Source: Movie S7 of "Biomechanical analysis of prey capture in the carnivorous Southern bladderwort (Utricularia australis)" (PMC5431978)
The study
The authors put live planktonic crustaceans, Ceriodaphnia dubia, a natural prey species, into small water-filled cuvettes with single bladderwort suction traps. The traps, on cut leaf fragments, were glued to a hollow needle. They filmed both partners and tracked the animal's outline and the trap's movements.

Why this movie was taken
It is one of 14 recordings (event 7) of a trap and an animal that touches its trigger hairs. Single-panel, greyscale, transmitted-light side view through a stereo microscope, without fluorescent markers or stain. The trap entrance faces left; a trapdoor carrying trigger hairs closes it, and the side walls are flexible and translucent. Recorded at 10,000 frames per second (0.1 ms per recorded frame), played at 10 frames per second; 390 frames. No clock or scale bar is printed. For scale, the entrance is 0.59 mm high and the animal is 0.44 mm long and 0.26 mm in diameter.

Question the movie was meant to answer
How do the animal, the trap and its contents move around the time the trigger hairs are touched, and how are these movements related in time?

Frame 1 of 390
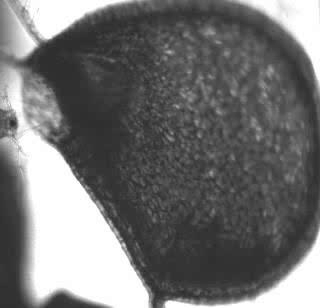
The system is a bladderwort suction trap and its crustacean prey, two partners that may be about to meet within milliseconds. The trap is a hollow, water-filled bladder with walls mainly two cell layers thick. From other work, the trap pumps water out over some 15–30 minutes or more, so internal pressure falls below ambient and the side walls bend inward, storing elastic energy [PMC4717191]. The trapdoor holds back the surrounding water until a touched trigger hair, probably acting as a lever, makes it buckle and swing inward; the walls then spring back and water rushes in with the prey. The experiment asks how the animal's contact and motion, door opening, wall recoil and movement of the contents follow one another.

Here the trap appears set and unfired: its entrance looks closed, with pale, translucent tissue, probably the door region, across the mouth, and no prey is visible inside. The side wall faces us, so its inward curvature, and hence the suction, is inferred rather than seen. Its cells and glands probably give the speckled texture, a useful reference for later wall movement. *Ceriodaphnia* is just outside, its dark eye and head toward the mouth and fine bristles, probably antennal setae, extending close to it. Contact with the trigger hairs cannot be confirmed yet.

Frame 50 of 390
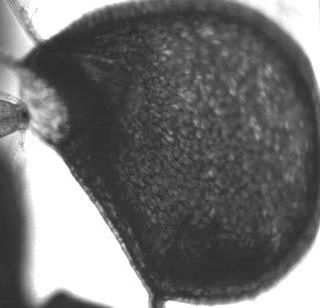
The trap has begun to fire, with the prey's head at its door. For about the first 4 ms *Ceriodaphnia* coasts toward the mouth and slows from roughly 0.02 to 0.005 m/s, as expected when water drag brakes a small swimmer, while the door keeps its shape. The animal then begins to speed up at about 4.4–4.6 ms. From about 4.6 ms, and mostly within 0.2 ms, the inner edge of the pale door region moves some 0.05 mm into the trap, turning from nearly straight to a rounded bulge, and by 4.9 ms the animal advances at about 0.1 m/s, some twenty times faster than just before. Door buckling, with inflow starting to pull the prey, would explain both, though a swimming stroke could account for the earliest part and the flow itself is unseen.

The thin line at the lower door stays fixed to the trap while the animal advances, so at least some of the bristles I called antennal setae are probably trigger hairs. That line is gone once the door bulges, consistent with the hairs being carried inward. The moment of contact is unresolved. The walls near the mouth shift only slightly, so most elastic recoil is probably still to come, and the prey remains outside.

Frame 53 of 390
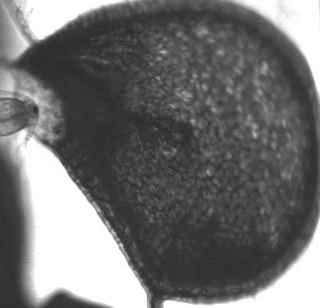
The trap is now sucking: within 0.3 ms its stored wall energy is turning into inflow that carries the prey in head first. *Ceriodaphnia* speeds up, and its eye and head pass across the entrance margin at roughly 0.2 m/s, while the fine appendages under the head stay tucked and travel with it. No swimming stroke is visible, so drag by the water is the likelier cause.

The whole trap meanwhile lunges toward the animal: mouth, side-wall cells and rear margin all move forward by roughly 0.02–0.03 mm, about 0.1 m/s, and the stalk attachment by about half as much. This is probably a reaction to the water it draws in, with the trap giving way on a flexible stalk and leaf mount. Behind the entrance, a dark tongue appears and lengthens into the bladder, with wall texture still showing through it. The side walls springing outward and bending the light differently would explain it, though moving door tissue or contents cannot be excluded.

The pale mottled tissue largely keeps its spots and moves with the trap, so part of what I called the door is probably entrance side wall; the free door flap may be hidden in the dark zone behind it.

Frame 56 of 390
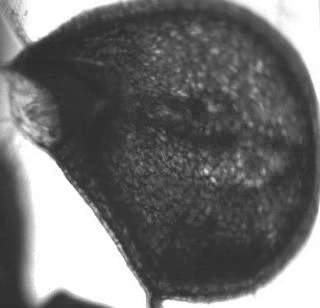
The trap's suction is now near full effect: *Ceriodaphnia* goes from head at the mouth to almost swallowed in 0.3 ms. Scaled to the animal's size, its speed climbs from roughly 0.5 m/s to between 1 and 2 m/s. Its eye and head vanish behind the opaque tissue inside the entrance, then most of the carapace follows; the rounded remnant still in the mouth is probably its rear. The body keeps its outline with no visible stroke, so water is carrying it passively through a door that must be open.

Meanwhile the dark tongue becomes a curved front that crosses the bladder to the back wall at 2–3 m/s, outrunning the prey. The wall's cell pattern persists, moving only with the trap, and parts inside the front brighten. That favours a fold travelling along the side wall as it springs outward, the recoil that probably drives the suction, though an inflow jet could contribute. The whole bladder keeps lunging forward, its mouth and rear margin each by about 0.03 mm and its stalk attachment by much less, so the trap is mostly being carried toward its prey; only its side wall visibly changes shape.

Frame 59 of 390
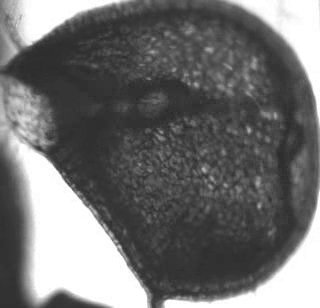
The trap has engulfed its prey: *Ceriodaphnia*'s rear leaves the mouth within about 0.1–0.2 ms, and only pale entrance tissue remains visible there. By the end a dark oval with a paler centre lies behind the entrance on the bladder's midline. Its size fits the animal's body seen through the wall, so it is probably the prey, though a wall fold could look similar. If so, the animal averaged roughly 2–3 m/s over 0.3 ms, meaning the inflow is still driving it.

The side wall finishes the first sweep of its unfolding: the paired dark creases along the midline fade toward the rear, while the cell pattern hardly shifts. Then, at the back wall, a new dark band separates and moves forward within 0.1 ms, with a kink near mid-height. It probably marks the steep edge of the now outward-curved wall, or a rebounding bending wave; inflow striking the rear is another possibility. Door closure cannot be judged.

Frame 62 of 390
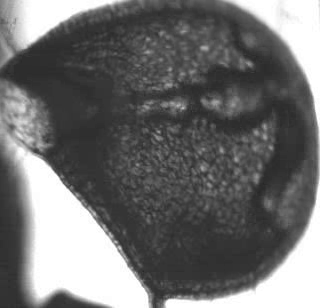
The prey is now well inside the trap and still being swept toward the back wall. Earlier I read the dark oval with a pale centre as probably *Ceriodaphnia*. It now travels along the bladder's midline while the wall cells beside it barely move, which supports that reading. Scaled to the entrance, its trailing end covers about 0.4–0.5 mm in 0.3 ms, roughly 1–2 m/s, and seems to slow in the last step, as expected when the inflow weakens or piles up against the rear. The oval lengthens slightly, so a moving wall bulge may be superimposed on the body.

Paired dark lines with a bright centre open behind it, perhaps a relief the jet or wake presses into the flexible wall. The rear band broadens and buckles forward above and below the midline, so the wall is still changing shape. Pressure from arriving water is a plausible cause, as is elastic rebound. The whole trap edges further forward, mouth and rear margin alike by about 0.02 mm; door closure remains hidden.

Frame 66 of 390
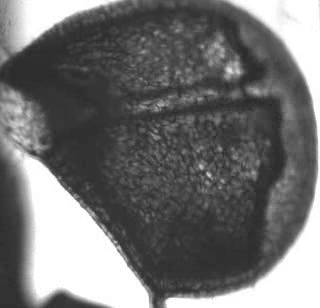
The trap's inflow appears to be braking at the rear, while the side wall takes on a sharply creased shape. The dark oval I took for *Ceriodaphnia* loses its outline within 0.1 ms as its lower rim merges with the rear band. The constriction at its trailing end still moves rearward, slowing from roughly 1.5 m/s to well below 1 m/s, as expected if prey and water pile up against the back wall. Because the body is no longer distinct, though, some of that oval may have been wall relief, so these speeds are not secure prey speeds.

The rear band thins and pulls forward off the margin, leaving a continuous paler strip, while the paired midline creases straighten and extend back to meet it. The wall cells between them keep their pattern. This suggests elastic folds shifting over the wall, probably under pressure from the arriving water; a turned prey pressing there is possible. The whole trap still edges forward by 0.02–0.03 mm, so its lunge outlasts the prey's entry, and door closure remains hidden.

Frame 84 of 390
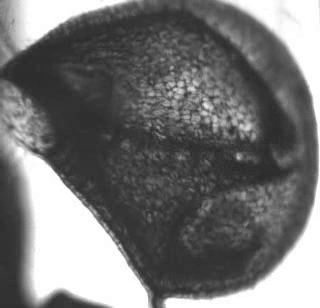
The trap enters a slower relaxation over 1.8 ms: its side wall reorganises the folds left by the rapid recoil, so the creased shape is transient. For roughly the first millisecond the midline creases drift stalkward at only about 0.1 m/s, while the rear band smooths on the upper side and breaks up toward the stalk, where a pale area expands forward. Then the upper crease speeds up to roughly 0.4 m/s, and the paired folds lose their separation.

Individual wall cells above the crease move no farther than the trap as a whole and become sharply resolved as it leaves them. That supports a fold travelling through the wall, probably as it curves outward and residual pressure differences relax; bending resistance and water drag could set the slower pace.

The trap's forward lunge ends at about 7–7.5 ms, after roughly 0.15 mm, and the bladder starts back: mouth, wall cells and lower rear margin retreat together by some 0.03–0.04 mm by the end. With suction spent, the bent stalk and leaf mount is probably springing back. *Ceriodaphnia* is no longer identifiable; the rounded outline near the stalk could be prey or wall relief. A faint lens-shaped outline clears behind the entrance, possibly door tissue, but closure remains unproven.

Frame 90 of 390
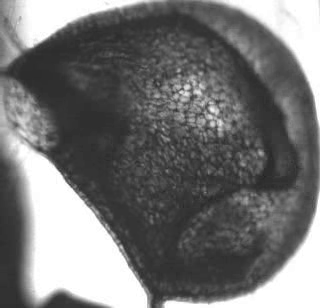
The trap's side wall keeps unfolding over 0.6 ms, in two steps. The upper midline crease first travels stalkward at roughly 0.2–0.4 m/s and closes on the lower one, and by about 0.3 ms the bright strip between them is gone. After a brief near-pause, the stalkward end of the rear band advances roughly 0.15 mm in 0.2 ms and joins the remaining fold, while wall cells ahead of the band appear as a rounded field. The cells move only with the trap, so the fold rolls through the wall. The enlarged, probably outward-curved area suggests that paired folds annihilate, lowering bending energy; residual pressure or circulating water could help.

Throughout, the bladder keeps swinging back from its lunge: the mouth retreats about 0.03 mm, mid-wall cells and the lower rear margin some 0.04–0.05 mm, and the upper rear margin about 0.02 mm. Such shared travel fits rebound on the stalk and leaf mount, with a little turning of the bladder. The outline near the stalk stays put, with cells visible across it, which slightly favours wall relief over tumbling prey. The lens behind the entrance blurs, weakening my door reading; closure remains unresolved.

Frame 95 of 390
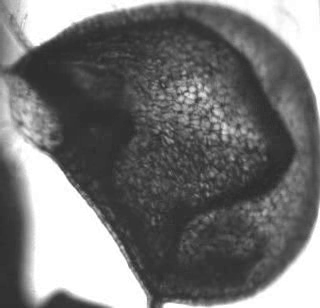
The trap's wall is merging its remaining folds into one smoother rim, probably because sharp bends cost more elastic energy than a single broad one. In the first 0.1 ms the pale strip inside the rear band fills in, while the wall near the stalk still pushes slightly toward the midline, narrowing the link between band and fold. Then the fold reverses and sweeps stalkward by about 0.1 mm within 0.2 ms, roughly 0.5 m/s. The square corner near the back wall is cut off, uncovering cells behind it. Flattening both the bulge and the corner points to elastic straightening; residual pressure differences could contribute.

The mouth draws back another 0.03 mm in 0.5 ms, and nearby wall cells and the lower rear margin retreat about as far; only the stalk attachment shifts less. The bladder is therefore still swinging back as one piece on its mount, with no sign that it is shortening. The rounded outline near the stalk keeps its place among the cells, so it shows no sign of moving prey, and door closure remains hidden.

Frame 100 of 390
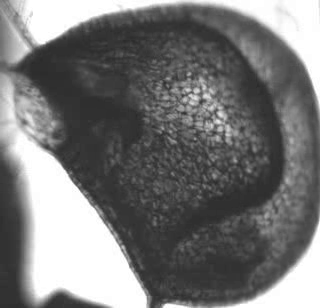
The trap's wall is still relaxing, mainly by blunting the sharpest bend left in its fold. Within about 0.3 ms the point aimed at the back wall retreats roughly 0.08 mm forward; a weakening kink runs along the rim away from the stalk, and the change then slows. Bending energy concentrated at a tight corner probably spreads along the fold, with the surrounding water damping it. The adjacent wall cells keep their pattern and move the other way with the trap, so the fold again moves through the tissue.

Toward the stalk the fold advances slightly and the rounded outline loses its sharp front rim, further favouring wall relief over prey. The mouth, wall cells and lower rear margin keep drawing back together, by about 0.03 mm, and the upper rear margin by about 0.01 mm, as expected if the bladder is still swinging and turning slightly on its mount.

Just behind the entrance a dark lobe extends inward farther than the mouth moves, and pale tissue clears below it. A local wall fold is likely; door tissue remains possible, so closure is unresolved.

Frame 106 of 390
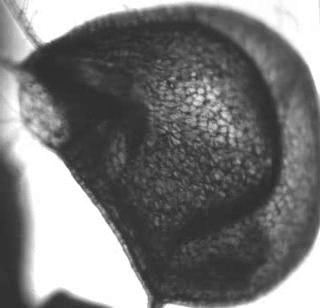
The trap turns its remaining fold into a smoother arc, at a slower pace than the earlier fold jumps. Over 0.6 ms the blunt corner toward the back wall retreats slightly, while the rim's upper shoulder moves outward and its lower limb shifts stalkward by roughly 0.05 mm. Spreading the curvature this way probably lowers bending energy, with wall and water damping the change.

The mouth withdraws fairly steadily, by about 0.03 mm. Wall cells and the rear margin travel 0.02–0.03 mm the same way, and the stalk attachment now begins to follow by about 0.01 mm. Most of this is the whole bladder swinging back on its mount; whether the side walls are also bowing outward as it fills lies along our line of sight and cannot be measured here.

Behind the entrance, the dark lobe now moves about as far as the mouth. The pale patch below it resolves into elongated cells that travel with the wall, favouring a wall fold over door tissue. Neither prey nor door closure can be identified.

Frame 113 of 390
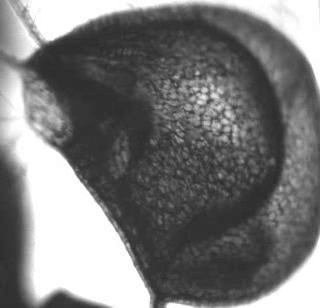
The trap's fast folding is over, and what remains is mostly motion of the bladder as a whole: over 0.7 ms the mouth, wall cells, fold and stalk attachment all move backward by roughly 0.02–0.03 mm. The mouth moves only slightly farther than the rest, so any change in length is weak at most. The stalk attachment, which lagged behind the bladder while it swung back, now moves along almost fully. Recoil of the trap on its flexible stalk or glued leaf, after being pulled forward during suction, remains the likeliest cause; water circulating inside could also push it.

The side wall's fold keeps its smooth arc and its place among the cells, so wall unfolding has nearly paused, probably because most bending energy is spent or resisted by wall and water. The lobe and elongated cells behind the entrance travel with the trap, again as wall rather than a swinging door would. *Ceriodaphnia* and door closure remain hidden.

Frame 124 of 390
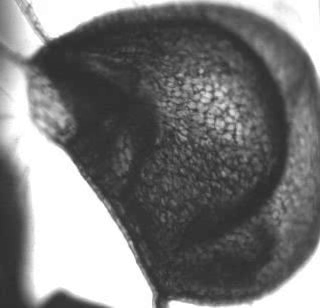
The trap is still swinging backward on its mount while its side wall changes only locally. Mouth, wall cells, main fold and stalk attachment move together by about 0.03 mm over 1.1 ms, slightly slower than before. This nearly rigid travel supports recoil of the whole trap on its flexible stalk or glued leaf, probably damped by the surrounding water, and leaves little sign that the bladder itself changes length.

Behind the entrance, the dark lobe gains a narrow extension between the patch of elongated cells and the rounded cell field, whose margin becomes crisper. The wall is probably refining a shallow crease there, as residual bending stress redistributes near the stiffer entrance. The stalkward limb of the main fold softens slightly, suggesting that its curvature is easing, though its arc keeps its place among the cells.

*Ceriodaphnia* remains unseen, and no door tissue can be followed, so the movie still cannot show here when the entrance reseals.

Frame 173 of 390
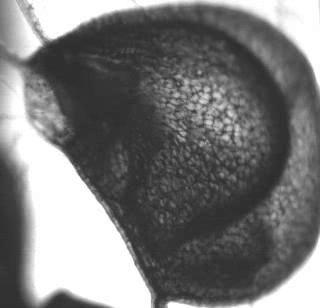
The trap has stopped swinging backward and now drifts slowly forward again. Within about the first 1–1.5 ms the backward motion stalls; over the rest of the interval the mouth and wall cells move forward by roughly 0.02–0.03 mm and the stalk attachment by about 0.01 mm. This reversal fits a damped elastic oscillation of the trap on its flexible stalk or glued leaf, though water still circulating inside could contribute.

Meanwhile the side wall resumes unfolding, much more slowly than in the early fold jumps. As its cells move forward, the main fold edges toward the back wall, so it rolls outward through the tissue by a few hundredths of a millimetre and the rounded cell field grows. Slow viscoelastic relaxation or residual inflow could drive this. The dark extension behind the entrance fades, so the crease I described was temporary.

Near the end, at about 16.6–17.2 ms, the entrance itself changes: the inner edge of the pale tissue straightens and moves some 0.02–0.03 mm toward the mouth, leaving a dim crescent behind it, while the spots keep their places. This reverses the sense of the firing bulge, so the door is probably regaining its outward curve, though bending of the side wall could look similar. When it first swung back is unknown. *Ceriodaphnia* remains hidden.

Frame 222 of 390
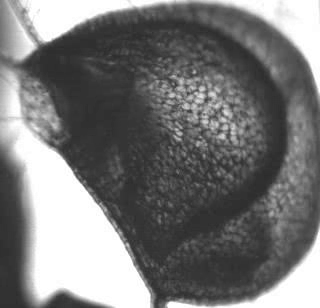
The trap's entrance is probably completing its reset to a closed shape. At about 17.6 ms a thin line emerges from the lower mouth margin beside the just-straightened inner edge, grows outward and darkens until about 19 ms, then stays attached to the mouth. It is probably a trigger hair folding back out as the door regains its outward curve: in other bladderworts, reclosing goes together with unfolding of the trigger hairs [PMC4717191]. Whether the seal is already tight cannot be seen.

The bladder meanwhile keeps swinging slowly forward, probably driven by the elastic recovery of its stalk and leaf mount and damped by the surrounding water. Over 4.9 ms the mouth moves forward by roughly 0.03–0.04 mm, faster at first and then slowing. The wall cells farther back follow by somewhat less, while the stalk attachment hardly moves, so the bladder probably pivots slightly about its stalk.

The side wall has nearly stopped unfolding. Its main fold now shifts forward about as far as the nearby cells, instead of rolling through them, so the slow outward spread I described has stalled. Most of the fast elastic energy is probably spent. *Ceriodaphnia* cannot be seen through the dark region behind the entrance.

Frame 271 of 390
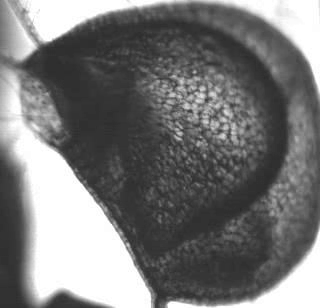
The trap has come almost to rest, about 22 ms after its door began to bulge. The forward swing on the stalk and leaf mount has ended. Over these 4.9 ms the mouth moves back by no more than about 0.01 mm, close to what can be resolved, and the mid-bladder cells and main fold stay nearly in place. That fits a mount oscillation damped out by water, and suggests that any circulation left inside no longer pushes the bladder measurably.

The side wall keeps its rounded shape, with only a slight readjustment at the fold's stalkward end, where a few more cells become visible. The fast elastic recoil appears spent, leaving at most weak viscoelastic creep. In other work, resetting takes some 15–30 minutes of pumping or longer [PMC4717191], so no inward curving would be expected yet.

The probable trigger hair lifts by about 0.02 mm relative to the mouth and becomes fainter, as a hair still straightening would, while the entrance's inner edge stays straight. The door therefore seems to hold its regained shape. *Ceriodaphnia* shows no identifiable movement through the wall.

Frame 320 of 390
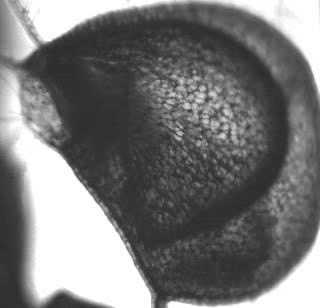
The trap as a whole is at rest, about 27 ms after its door began to bulge, and only a slow local adjustment of the side wall continues. The mouth, mid-bladder cells and stalk attachment stay within roughly 0.01 mm of their places over these 4.9 ms, so the swing on the mount shows no sign of resuming.

The stalkward limb of the main fold still draws back from the stalk, by about 0.05 mm and mostly in the first half of the interval, uncovering wall cells that hardly move. The bend therefore still migrates through the tissue and its arc becomes slightly rounder. At about 0.01 m/s, far below the early fold jumps, this fits the weak viscoelastic creep I suggested, probably relieving bending stress left in the wall; a small residual pressure difference could also contribute.

The entrance keeps its straight inner edge, so the door shows no sign of reopening. No motion identifiable as *Ceriodaphnia* crosses the wall.

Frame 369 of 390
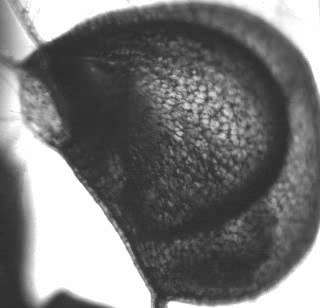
The trap remains at rest on its mount while its side wall keeps redistributing the curvature left in the main fold. About 32 ms after the door began to bulge, the mouth, mid-bladder cells and stalk attachment still hold their places. The stalkward limb draws farther from the stalk by another few hundredths of a millimetre, uncovering more wall cells, while the fold's upper rear part bows very slightly toward the back wall. The cells barely move, so the bend still migrates through the tissue.

Along most of the limb the withdrawal has roughly halved, to 0.02–0.03 mm over 4.9 ms; only its tip beside the lower margin still moves at about 0.01 m/s. Such fading fits viscoelastic creep relieving bending stress, though a small residual pressure difference, itself dying away, would look similar. The opposite shifts along one fold suggest a change of shape more than a uniform swelling of the bladder.

The entrance looks unchanged, and *Ceriodaphnia* cannot be identified, so the survival of the prey and the tightness of the seal remain unknown.

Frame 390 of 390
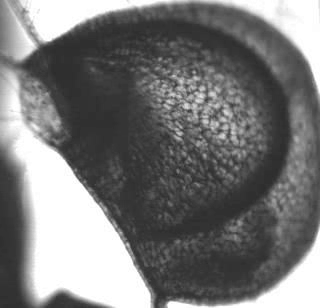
The trap ends the recording at rest, about 34 ms after its door began to bulge, with its side wall close to a stable shape. Over these 2.1 ms the mouth, wall cells and stalk attachment hold their places. The main fold bows toward the back wall by at most about 0.01 mm, near what can be resolved, and its stalkward limb withdraws by no more than that. The creep I described is therefore still dying away, which weakens the case for a sustained pressure difference, though this interval is short.

The movie thus separates the timescales: prey capture took about a millisecond once the door bulged, fold jumps continued for several more, and mount swing, the entrance's probable return to its closed shape and wall creep took tens. No inward curving has begun, as expected if resetting awaits slow pumping. *Ceriodaphnia*'s fate stays hidden behind the wall, and the moment the door first resealed is not resolved.

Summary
A bladderwort trap stores elastic energy in walls bent inward by water pumping (known from other work), then releases it as suction. *Ceriodaphnia* coasted to the entrance for about 4 ms, slowing to about 0.005 m/s. It began to speed up at 4.4–4.6 ms, and the entrance's inner edge bulged inward at 4.6–4.9 ms, probably as the door buckled. The animal accelerated passively to about 1–3 m/s, its head crossing the entrance by 5.2 ms and its rear disappearing by about 5.6–5.7 ms. Meanwhile a curved front crossed the side wall at 2–3 m/s, probably a fold travelling as the wall sprang out, and the whole trap lunged toward the prey. An oval, probably the prey, moved rearward until about 6.1 ms, then lost its outline. Transient folds merged into one rounded rim by about 10 ms. The trap lunged about 0.15 mm by 7–7.5 ms, swung back until about 13.5–14 ms, forward again, and rested by about 22–24 ms. At 16.6–19 ms the entrance edge straightened and a probable trigger hair folded out, as expected if the door regained its outward curve. One fold crept, ever more slowly, until about 37 ms. No resetting appeared by 38.9 ms.

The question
Partly. The movie orders the main visible movements well: slow approach, prey acceleration and entrance bulging within about 0.3 ms of each other (frames 44–50), head entry, whole-trap lunge and the start of wall recoil (50–53), near-engulfment as the front crosses the wall (53–56), and disappearance (by 57–58). Wall recoil overlaps suction rather than following it. Probable braking at the rear (62–66), fold merging (66–100), the swing back (76–140) and forward (140–230), and the probable return of the door's shape (167–190) come later. The movie does not resolve trigger-hair contact, so the delay from touch to opening is unknown. Inflow is only inferred, the moment the door first reseals is hidden, and the prey inside is uncertain after frame 62.

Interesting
1. Wall folds form, travel and merge while the cells move only with the trap. The wall may recoil as snapping elastic sheets, through several intermediate shapes. I am fairly confident that folds travel, less so about the mechanics. The bladder's profile ends about 0.04 mm shallower than before firing, as expected if a flattened bag fills and widens toward us. Simultaneous face-on and side views, with thin-shell models using measured stiffness, would test this.

2. The whole trap, rear margin included, lunges toward the prey during suction, then swings back, forward and to rest. Inflow reaction and a flexible mount are the likeliest causes; the movement is clear, its causes are not. Firing the same trap held or free, and with stiff or soft mounts, would separate them and show whether the lunge speeds capture.

3. The entrance edge straightens and a hair folds out some 12–14 ms after the door buckled, long after the prey has gone in. This may be the last step of reclosure or a late unbuckling of a door already shut; the side view cannot tell. In other work on bladderworts, reclosing takes 0.5–300 ms [PMC4717191]. Filming the entrance from the front with tracer particles would show when flow through it stops.

